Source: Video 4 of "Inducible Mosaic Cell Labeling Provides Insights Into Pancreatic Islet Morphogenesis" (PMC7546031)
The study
The authors build transgenic zebrafish in which scattered single endocrine cells of the pancreas can be labelled on demand, and use live confocal imaging in larvae to study cell shape and behaviour while islets form.

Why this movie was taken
Cells were sorted as isolated/loosely assembled or as part of a cluster (4 or more cells); this one is labelled "clustered". Larvae (pax6b:GFP; neurod:Gal4ER; UAS:LifeActTdT) received a Notch inhibitor at 4 days post fertilization to trigger early secondary islet cells, then tamoxifen to switch on the label in a few cells. Green (pax6b:GFP) marks all endocrine cells; red (LifeActTdT) marks actin in the labelled cell. A two-colour image gives the context; the time series shows the red channel alone, in grey. Single panel, probably maximum projections of confocal stacks, about 2 min apart; printed clock reaches 24 min. No scale bar is visible in the two frames checked.

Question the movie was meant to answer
What do the shape and outline of a single endocrine cell within a cluster do over tens of minutes?

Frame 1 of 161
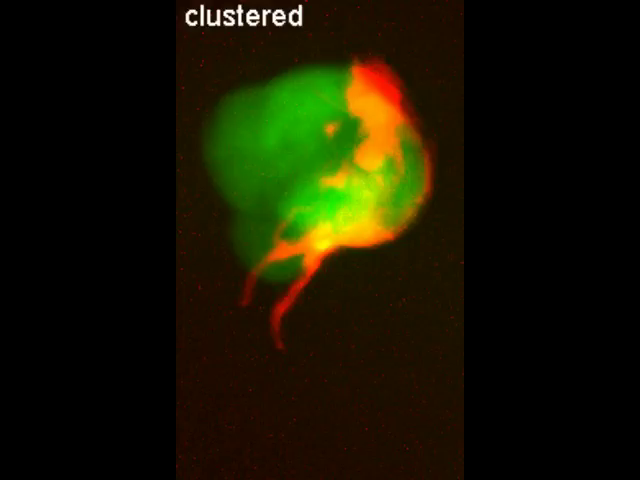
This is a young pancreatic islet in a zebrafish larva: a compact mass of endocrine cells, all carrying pax6b:GFP, with LifeActTdT marking actin in only one or a few of them. Secondary islet cells normally arise from Notch-responsive progenitors lining the pancreatic duct. Blocking Notch releases those progenitors to differentiate early, and the new cells then have to gather into islets. Work on islet assembly in zebrafish suggests that exploratory actin-based filopodia find neighbours and help start clustering (PMC5818004), so the question is whether a cell already in a cluster settles down or keeps remodelling its edge.

Here the labelled material is far from a simple round cell. It lies as a crescent along one flank of the cluster, with an actin-dense part at one end and a thin outer rim running to a second actin-rich region. Dim LifeActTdT overlaps GFP inside the rim, while GFP-positive neighbours elsewhere carry none, so the rim is probably the actin-rich cortex of a labelled body rather than an arm around a neighbour. From the second region two long processes extend, at least one well beyond the GFP-positive mass, so clustering has not abolished outward reach. They may be probing surrounding tissue or holding onto something unlabelled, such as duct or vessel. Smaller labelled patches lie among the neighbours, probably protrusions between cells. The projection flattens depth, so I can't tell whether one cell or two adjoining ones make this shape, and a single frame cannot show which parts move.

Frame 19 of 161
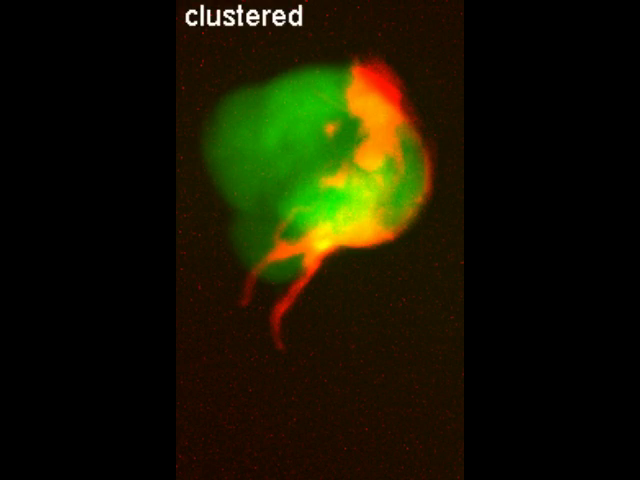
The labelled cell and its neighbours show no change here: both long processes, the rim and the small patches between cells keep the same outline. No clock is printed, so this is probably the opening two-colour picture held on screen, and the stillness says nothing about whether the cell's actin is stable. Real turnover can only be judged once the LifeActTdT time series begins.

The still does offer one more clue about the cell's architecture. LifeActTdT overlaps pax6b:GFP in the thick body and the second actin-rich region, but the far ends of the processes show LifeActTdT with little visible GFP. That would fit slender, actin-filled extensions holding too little cytoplasm for GFP to show, reaching past the endocrine mass. Some of the overlap could instead come from GFP-positive neighbours lying above or below in the projection.

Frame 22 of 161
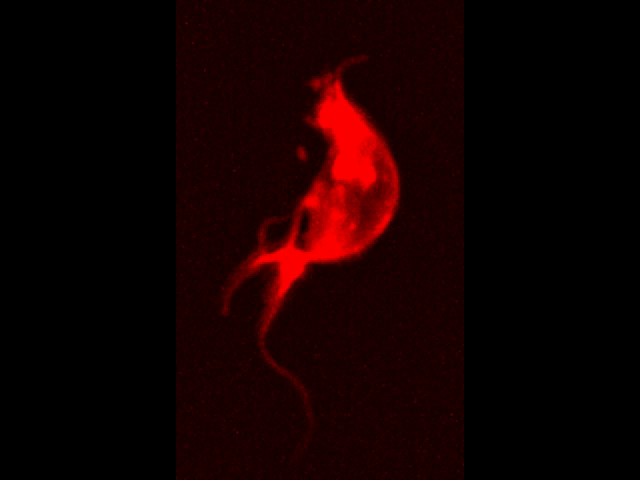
The labelled cell reaches much farther than in the two-colour picture, so its protrusions have probably grown between the two images. LifeActTdT alone shows the longer process tapering from a thick root into a fine, winding thread, now roughly the length of the labelled body itself, while its shorter partner keeps a similar reach. In the two-colour picture the longer process stopped abruptly while still bright, so faint display alone cannot have hidden the added thread. Actin polymerisation probably drove it, although the imaged depth could also differ.

A thin filament and small projections also mark the opposite end, so actin-rich extensions leave from both poles. Between the paired processes and the body, fine strands form loops, probably wrapping unlabelled neighbours. The body's outline differs too, so the whole cell, not just its tips, has shifted shape. No clock is shown and the time since the two-colour image is unknown, so no growth speed can be given.

Dim LifeActTdT again fills the space inside the rim, which fits a labelled cell body bounded by its actin-rich cortex; the brighter mass is either part of it or a second labelled cell overlapping it.

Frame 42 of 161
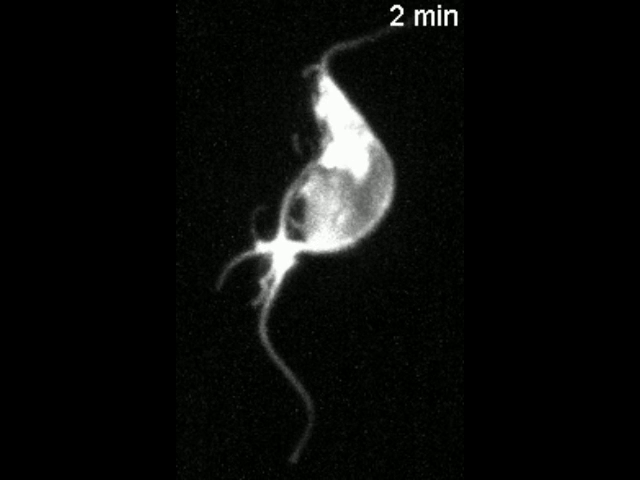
The cell's thin extensions remodel within two minutes while its body and main process hold, so being in a cluster has not quieted its edge. From the pole opposite the paired processes, the thread now reaches at least twice as far, running out of view beneath the clock, while the small projections beside it are reduced. That speed fits actin-driven, filopodium-like growth; the cell is only slightly brighter overall, too little to account for the gain. There are losses too: the outer loop between the short process and the body has opened into a faint hook, and the short process is thinner and slightly shorter. The opened loop weakens my idea of stable wrapping around a neighbour.

The long process keeps its curve and end position, as if anchored, though a ragged side protrusion has appeared near its root. The gap beside the body has widened, with a fine strand now crossing it. The earlier LifeActTdT-only picture matches the 0 min time point.

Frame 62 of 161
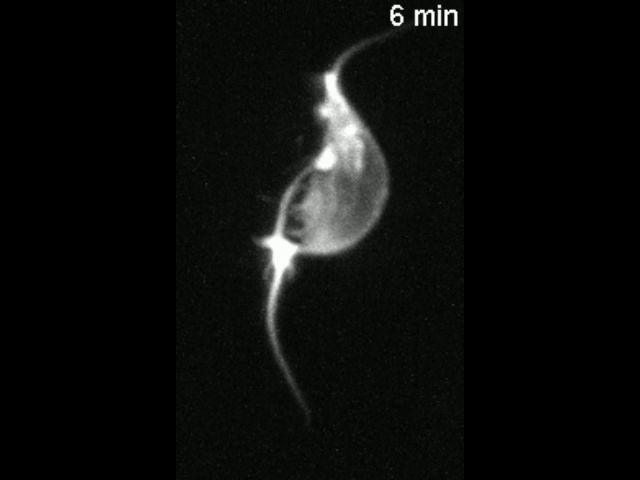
The cell now pulls in reach on one side, so its protrusions are not lasting fixtures. The short process is mostly gone by 4 min and only a stub by 6 min, consistent with actin-filament disassembly and inward pulling. The long process loses its hooked end and straightens, its tip retreating in both steps until about a fifth of its length is gone, so this tip was not anchored. Dimming may hide the faintest tip, but not explain the straightening. Around the actin-rich hub where they root, the ragged side protrusion disappears and short spikes are present by 6 min, so retraction and new probing probably coexist. The thread at the opposite pole persists.

Inside, the thick LifeActTdT mass breaks into discrete patches and dims more than the hub, suggesting actin redistribution, although a depth shift could contribute. Along the body's concave side, the gap lengthens between the body and an actin-rich strand that runs from the hub to the thick mass, with several finer strands bridging it. These resemble retraction fibres left as labelled material pulls away while still attached, but could instead be protrusions between neighbours.

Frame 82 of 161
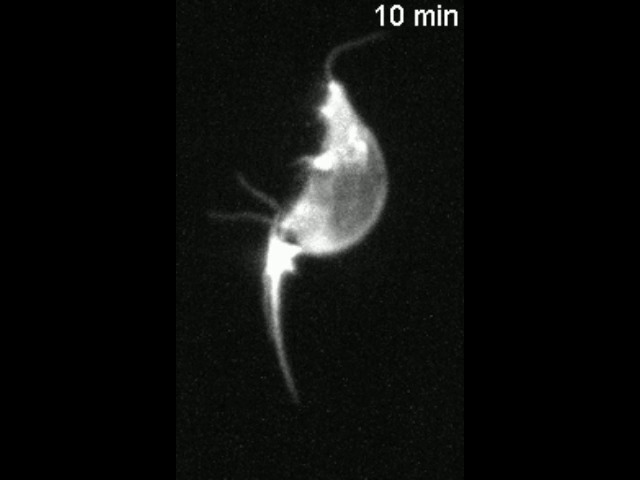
The cell redirects its reach: within two minutes it sends two filopodium-like threads outward from its concave flank beside the hub, while older processes shorten. Both root on the actin-rich concave-side strand. One seems to lengthen from a faint filament already on that strand at 6 min; the other is probably new, since it leaves the strand away from the hub's former spike. Both persist at 10 min, after the brighter 8 min image has passed, so display gain cannot explain them. Actin polymerisation probably drives this outgrowth, perhaps to sample neighbours or matrix on a fresh side. The long process keeps retracting slowly, and the opposite thread is shorter by 10 min, even when judged against the body's own brightness.

Meanwhile, the gap beside the concave-side strand closes to a small hole near the hub. LifeActTdT-rich material fills it at 8 min, and by 10 min the strand can be followed only near the hub; farther along, the flank is straight and a short free thread projects from an actin-rich spike where the strand used to join the thick mass. This weakens my retraction-fibre idea: the finer bridging strands may instead have been protrusions helping close the gap. Spreading of the body and merging or release of the strand could both contribute, although the projection could also hide a gap behind overlapping material.

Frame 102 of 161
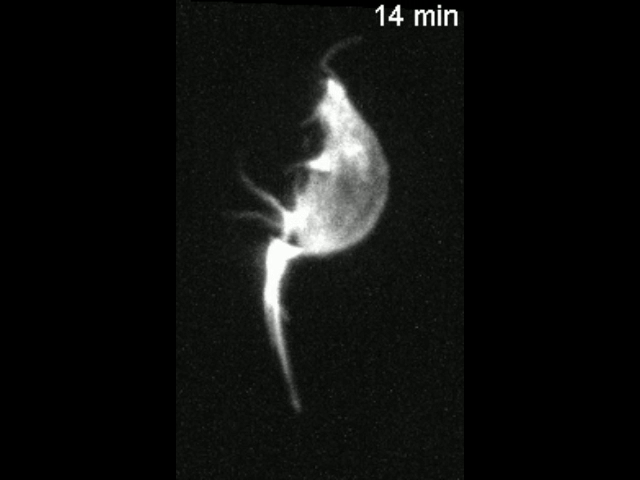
The cell now builds up one of its two new protrusions and draws in the other, so neighbouring extensions are regulated separately. LifeActTdT gathers into a dense node where both threads root, at the flank beside the remaining hole. The thread nearer the opposite pole thickens from its base and by 14 min carries a faint extra tip, while the one nearer the hub shortens and bends. Local actin assembly or bundling probably reinforces the first. The opposite-pole thread also shortens steadily; since the cell looks brighter by 14 min, fading is an unlikely cause.

The long process stops retracting and gains slightly at its tip by 12 min, then roughly holds. Its dense actin extends farther outward from the hub as the hub's spikes smooth away: LifeActTdT in its outer half, relative to the body, is about 40% higher at 12 min than at 10 min. A small side branch appears too, consistent with actin redistributing into this process. Fine filaments and a faint, ragged fringe form along the concave flank, where the spike keeps its short thread, so probing continues there too. The hole stays open: closure has stalled.

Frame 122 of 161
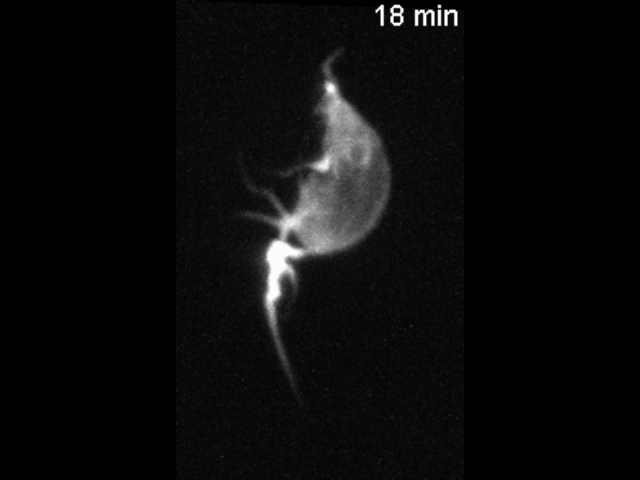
The cell steps up exploration on its concave flank. The actin spike there lengthens its short thread by 16 min and clearly by 18 min, even as the rest of the cell dims, so this is real outgrowth, probably driven by actin polymerisation. The fine filaments nearer the opposite pole fade, and that pole's thread keeps shortening.

The reinforcement I described at the flank node did not last: its thicker thread becomes thin and kinked while its tip holds, and its bent partner straightens. The long process keeps its reach but loses about a third of the LifeActTdT in its outer half relative to the body, so the outward actin spread is already reversing. By 18 min its dense root turns lumpy and sends out a curved side branch, perhaps as actin bundles split or its membrane spreads around something unlabelled. The hole near the hub remains open.

Inside the body, a bright LifeActTdT patch gives way to a small ring around a darker centre. It could be actin around a compartment or a cortical cup, or an indentation by a neighbour; the projection cannot distinguish these.

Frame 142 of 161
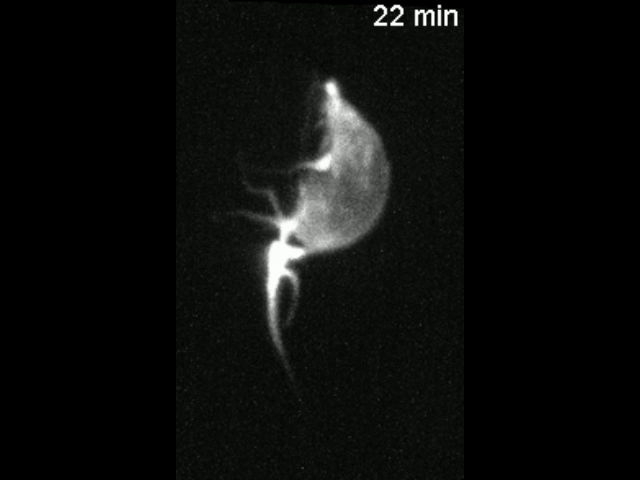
The cell finishes withdrawing the opposite-pole thread while holding or extending others on its concave side, so its reach shifts rather than simply declines. That thread collapses to a stub by 20 min and is gone by 22 min, leaving a blunt, actin-dense tip. Brighter display cannot explain this loss; actin disassembly with inward pulling probably does.

Meanwhile the concave-flank spike's thread gains a very faint tip by 20 min that nears the end of the kinked thread from the flank node, then holds at 22 min. I can't tell whether they touch in depth. The node's straighter partner extends by 22 min, and a faint fringe returns along the concavity near the opposite pole; it strengthens relative to the body, so it is not just display gain.

The long process, by contrast, thins and draws back: it loses about another third of its outer LifeActTdT relative to the body, and its visible length falls by roughly a sixth, though a tip too faint to see could persist. Its lumpy root smooths by 20 min as the side branch lengthens and curves back toward the shaft, perhaps around something unlabelled. The hole near the hub stays open. The ring inside the body is still present at 20 min and breaks into streaks by 22 min, making a stable actin-lined compartment less likely.

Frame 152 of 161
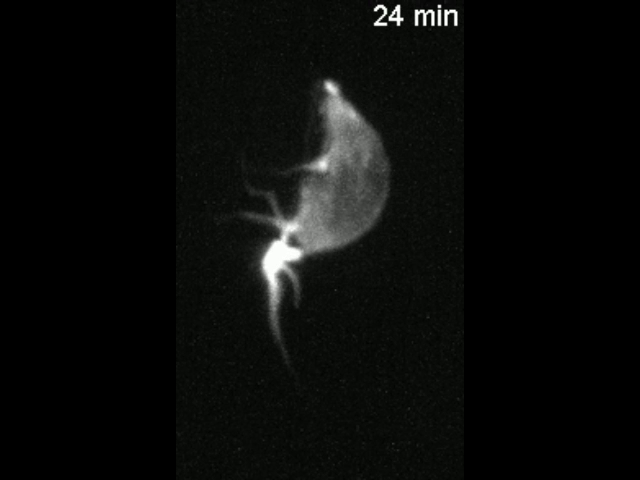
The cell lets its long process thin further while the hub at its root becomes rounder, continuing a loss under way since about 14 min. By 24 min the dense LifeActTdT at the root is a compact knob that bulges outward, while the outer shaft holds only about a third of the signal, relative to the body, that it had at 14 min. Actin flowing inward or bundles contracting toward the root could do this, as could local disassembly along the shaft. The hub is too bright in this display to show whether it gained what the shaft lost. The visible tip is also slightly shorter, although its end may simply be too faint. The side branch shortens and uncurls, so my idea that it was wrapping around something loses support.

The concave-flank thread and both flank-node threads keep their reach, with the kink unchanged; the spike's base is smaller. The opposite pole stays blunt and the hole stays open.

Over 24 minutes, then, this clustered cell fills and smooths its body early on, then largely holds that crescent, while its protrusions grow, bend and withdraw within minutes. Whether they pull on or signal to neighbours can't be judged here, because the neighbours are unseen.

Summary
Secondary islet cells gather into clusters, and actin-based filopodia are thought to help them find neighbours (PMC5818004). Here a LifeActTdT-labelled cell (possibly two overlapping) lies along one flank of a pax6b:GFP-positive cluster and stays in place while its edge keeps remodelling. At 0 min it has paired processes from an actin-rich hub and a thin thread at the opposite pole. The thread reaches at least twice as far at 2 min. By 6 min the short process is reduced to a stub and the long one is retracting. By 10 min two threads have grown from an actin-rich strand on the concave flank near the hub, and the body has filled most of the gap beside that strand and become smoother. The long process roughly holds its reach from 12 to 18 min, but its outer actin falls steadily from 14 min and it draws back again. A concave-flank spike, with a short thread from 10 min, lengthens it mainly at 16–20 min. The opposite-pole thread is gone by 22 min, and the hub forms a rounder knob by 24 min. Local actin assembly, disassembly and contraction probably drive these changes, but force and filament turnover were not measured.

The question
The movie answers this partly. Being in a cluster does not make this cell quiescent: its body becomes smoother in the first 10 min and then largely keeps a crescent outline, while individual protrusions extend, bend, branch or withdraw over minutes. Frames 22, 42, 62 and 82 show early retraction, new threads and gap filling; frames 102, 122, 142 and 152 show the steadier body with continuing remodelling at its edge. Frame 1 places the cell in the cluster. Not all protrusions are brief: the two flank threads from 8 min are still there at 24 min. This fits the study's supplementary Table S6, where isolated and clustered cells have similar numbers of dynamic events (10.3 and 10.0) but clustered cells have more stable filopodia (3.57 against 0.27). The companion movies agree broadly: isolated cells extend and withdraw processes, and another clustered cell keeps several for 28 min. It remains unclear whether the label is one cell and what the protrusions touch. With no scale bar, speeds cannot be set against the roughly 3 µm/min reported for early beta-cell filopodia (PMC5818004). Changing brightness, a clipped hub and projection limit measurements of faint tips, actin amount and volume.

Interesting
First, after 6 min new body threads arise on the concave side, while the convex rim stays smooth throughout. In frame 1 the GFP-positive neighbours lie mainly on the concave side, so the cell may be probing inward and suppressing protrusions at its free edge. I am moderately sure of the bias, less so of the contacts. Image both channels throughout in 3D and count protrusions by facing side across many cells.

Second, the hub stays actin-rich while its processes come and go. Actin in the long process rises to about 12 min, then falls to a third of its 14 min level by 24 min. The hub may be a contractile or adhesive organising site. Persistence is clear; function is a guess, and whether actin returns to the hub could not be measured. Image myosin and adhesion reporters, photobleach the hub, or cut a process with a laser and measure recoil.

Third, the concave-side strand disappears over most of its length as the gap closes, leaving threads rooted near the hub and a threaded spike at its other end. The strand may be a scaffold that the body spreads onto and that seeds new filopodia, or the edge of a second labelled cell. Confidence is low. Add membrane and nuclear labels and image faster than every 2 min between 6 and 10 min.

